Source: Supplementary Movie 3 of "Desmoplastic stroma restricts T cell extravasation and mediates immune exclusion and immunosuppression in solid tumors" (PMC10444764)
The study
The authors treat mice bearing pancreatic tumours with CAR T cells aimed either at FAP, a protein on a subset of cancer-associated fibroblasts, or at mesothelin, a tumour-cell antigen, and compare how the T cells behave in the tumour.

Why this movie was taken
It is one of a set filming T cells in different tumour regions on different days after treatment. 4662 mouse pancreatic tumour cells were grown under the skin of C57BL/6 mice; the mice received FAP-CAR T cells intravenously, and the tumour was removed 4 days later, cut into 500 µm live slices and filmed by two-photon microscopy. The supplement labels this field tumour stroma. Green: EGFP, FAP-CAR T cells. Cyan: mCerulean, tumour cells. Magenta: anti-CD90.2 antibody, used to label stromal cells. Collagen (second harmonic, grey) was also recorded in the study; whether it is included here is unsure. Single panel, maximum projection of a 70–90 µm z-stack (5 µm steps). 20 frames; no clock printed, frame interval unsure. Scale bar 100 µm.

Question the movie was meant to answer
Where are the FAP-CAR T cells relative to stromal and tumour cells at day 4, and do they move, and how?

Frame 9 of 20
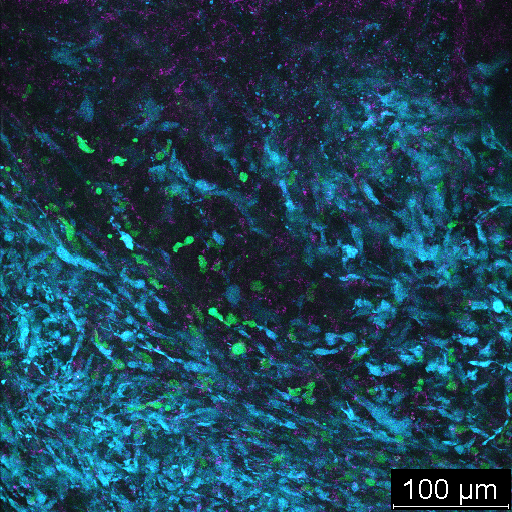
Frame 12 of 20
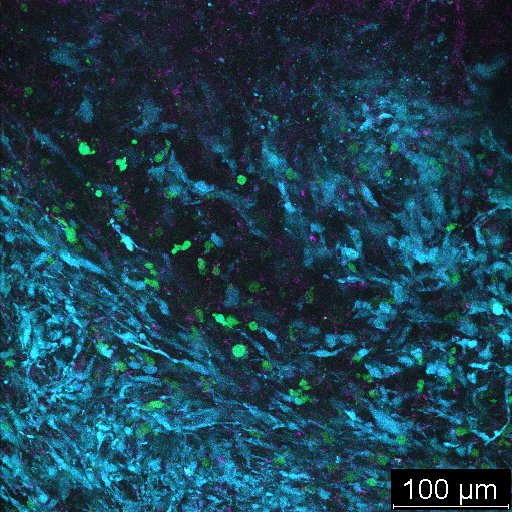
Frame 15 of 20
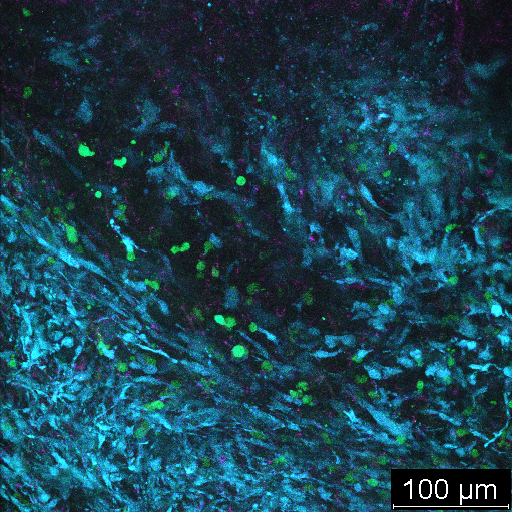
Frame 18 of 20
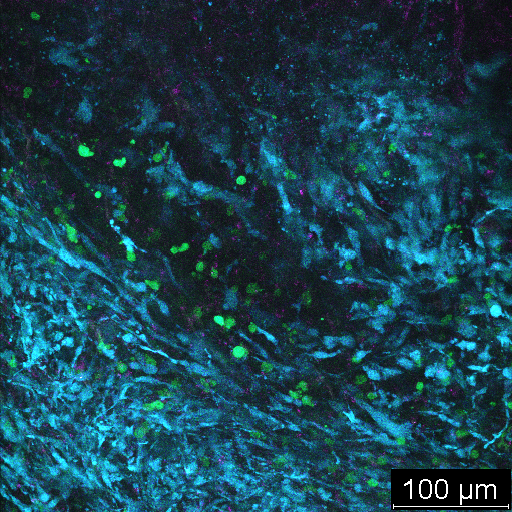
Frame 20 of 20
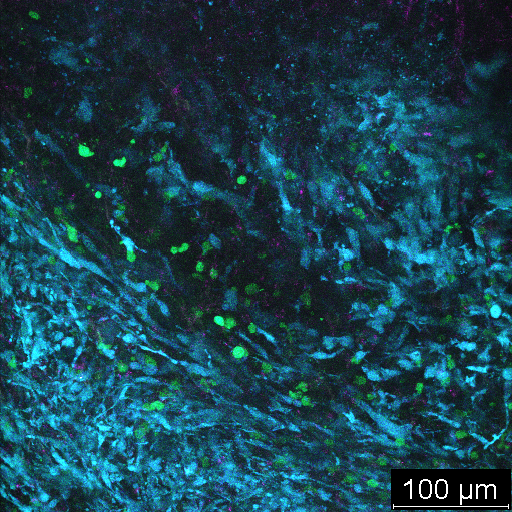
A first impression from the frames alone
T cells in stroma and tumour areas fall nearly still together, while some keep reshaping in place. Seen: early bursts of 8–15 µm per interval give way from about frame 10 to pausing and retraction. By frames 16–20 almost all T cells hold position, yet some still become two-lobed or flattened. A shared time course in both compartments argues for a common cause (falling oxygen or nutrients, temperature, laser dose) over each cell finding its own target. Known: T-cell crawling needs metabolic and actomyosin activity. Inference: continued reshaping without travel suggests traction or polarity fails before contractility does. If so, a day-4 arrest scored late in such slices would overstate target engagement.

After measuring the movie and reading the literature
Therapeutic T cells slow together in tumour slices
In both day-4 tumour-slice movies of FAP-CAR T cells, a moving minority comes almost to a standstill partway through the recording across tumour and non-tumour areas, and the cause (a slice running down, tissue settling, or T cells finding targets) was not tested.

The cause of the slowing could not be tested: the movies hold no oxygen, viability or laser-dose control and no usable control T cells, and FAP is not imaged. What can be said is descriptive.

The movie asks whether FAP-CAR T cells move in day-4 tumour stroma. A minority do at first, then almost none. After local registration, about 53 of 323 T-cell object-observations lose most of their overlap within two frames early on, and 0 of 193 late. In Movie 4, the day-4 border field, it is about 105 of 518 and 2 of 243. Tumour-cell blobs in the same early frames lose it in 11 of 823 and 35 of 1114. Image correlation agrees, rising from about 0.75 to 0.98, and late frames given early drift and magenta noise still score 0.97 (Movie 3 only).

The first reader's early "bursts" are partly the slice settling: tissue moves 4.9 um in the first interval and about 0.15 um late. The median T-cell step was only 1.0-1.4 um in the first five intervals. Slowing appears in tumour-dense, tumour-poor, CD90-rich and CD90-poor areas, though one tumour area lags 2-3 frames.

Several results count against a strong reading. Spot linking gave as many long steps for tumour cells as for early T cells, and few T-cell long steps in the first interval. More T cells become detectable as magenta bleaches. Tumour cells also become steadier, and in Movie 4 local tissue deformation falls near the time the T cells slow, so mechanical settling remains a serious rival. Movies 3 and 4 may be one slice. Day-7 Movies 5 and 6 are nearly still from the start, and Movies 1-2 cannot be tested.

Late reshaping in place is not above the still-movie reference here (7 of 42 against 3 of 15) but is common in Movie 4 (24 of 49). No force was measured, so the idea that traction fails before contractility is unsupported.

Slice rundown or light dose is my leading inference, about 0.5. Low oxygen slows tumour T cells and slice motility needs mitochondria, but this slice had oxygenated flow at 37 C. The paper pools track speeds by day and region (Fig. 3) and reads one cell's arrest at 68 min as target engagement (Supp Fig. 7h). A reviewer questioned slow speeds. What is new is small: a time-dependent slowing in two fields, and a reason to ask for time-matched controls.

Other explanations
(1) Mechanical settling or release under the anchor, about 0.22. FOR: tissue shift decays over the same frames in Movie 3, and local residual and tumour-cell change fall near the T-cell slowing in Movie 4. AGAINST: mean drift in Movie 4 stays about 0.3-0.7 um per interval through the slowing; T cells change far more than tumour cells. Not excluded. 
(2) Antigen engagement on FAP+ fibroblasts, about 0.15. FOR: the source reads arrest this way (Supp Fig. 7h). AGAINST: slowing in CD90-rich and CD90-poor areas alike. FAP is not imaged. 
(3) Drift, bleaching or focus artefact, about 0.08. AGAINST: simulated 0.97 and the tumour-cell control. FOR: z is lost in projection, the number of detected cells changes, and the simulation was run for one movie only. 
(4) Unequal frame intervals, about 0.05: no clock; in Movie 4 drift persists while T cells slow.

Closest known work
Nearest: PMC6423744 (passages opened): tumour T cells very slow below 5 mmHg O2, restored by breathing oxygen. Same: T-cell stalling; differs: in vivo, oxygen measured, no decline within a slice recording. 
PMC10928223 (passages opened): CD8 motility in tumour slices needs TCA cycle/OXPHOS; drugs, not spontaneous decline. 
PMC4600956 (passages opened): T cells in human tumour slices, surface damage and photobleaching; no time-dependent arrest in passages read. 
PMC10444764 (source): one-cell arrest read as engagement. 
PMC7982483 (abstract only): general live-imaging caution. 
Left as new: only the description of slowing within a recording in these two day-4 CAR T fields. Searches were few and cover open papers' titles and abstracts, so rundown in slices may be well known in practice.

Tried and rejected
Rigid registration to frame 1 (jumps at frame 18). Linked-spot displacement as main evidence: cyan control gives as many >5 um links as early T cells, so overlap and correlation are used. T-cell correlation in Movies 1-2: 0.73-0.81, noise-dominated. Late reshaping as a general state: 7 of 42 in Movie 3 against 3 of 15 in Movie 5, but 24 of 49 in Movie 4, so left open. Smooth drift plus magenta bleaching as the cause in Movie 3: simulation 0.97. Speeds in um/min not computed: interval could be 3 or 6 min. Earlier probability of 0.65 for rundown lowered because of the Movie 4 tissue measurements.

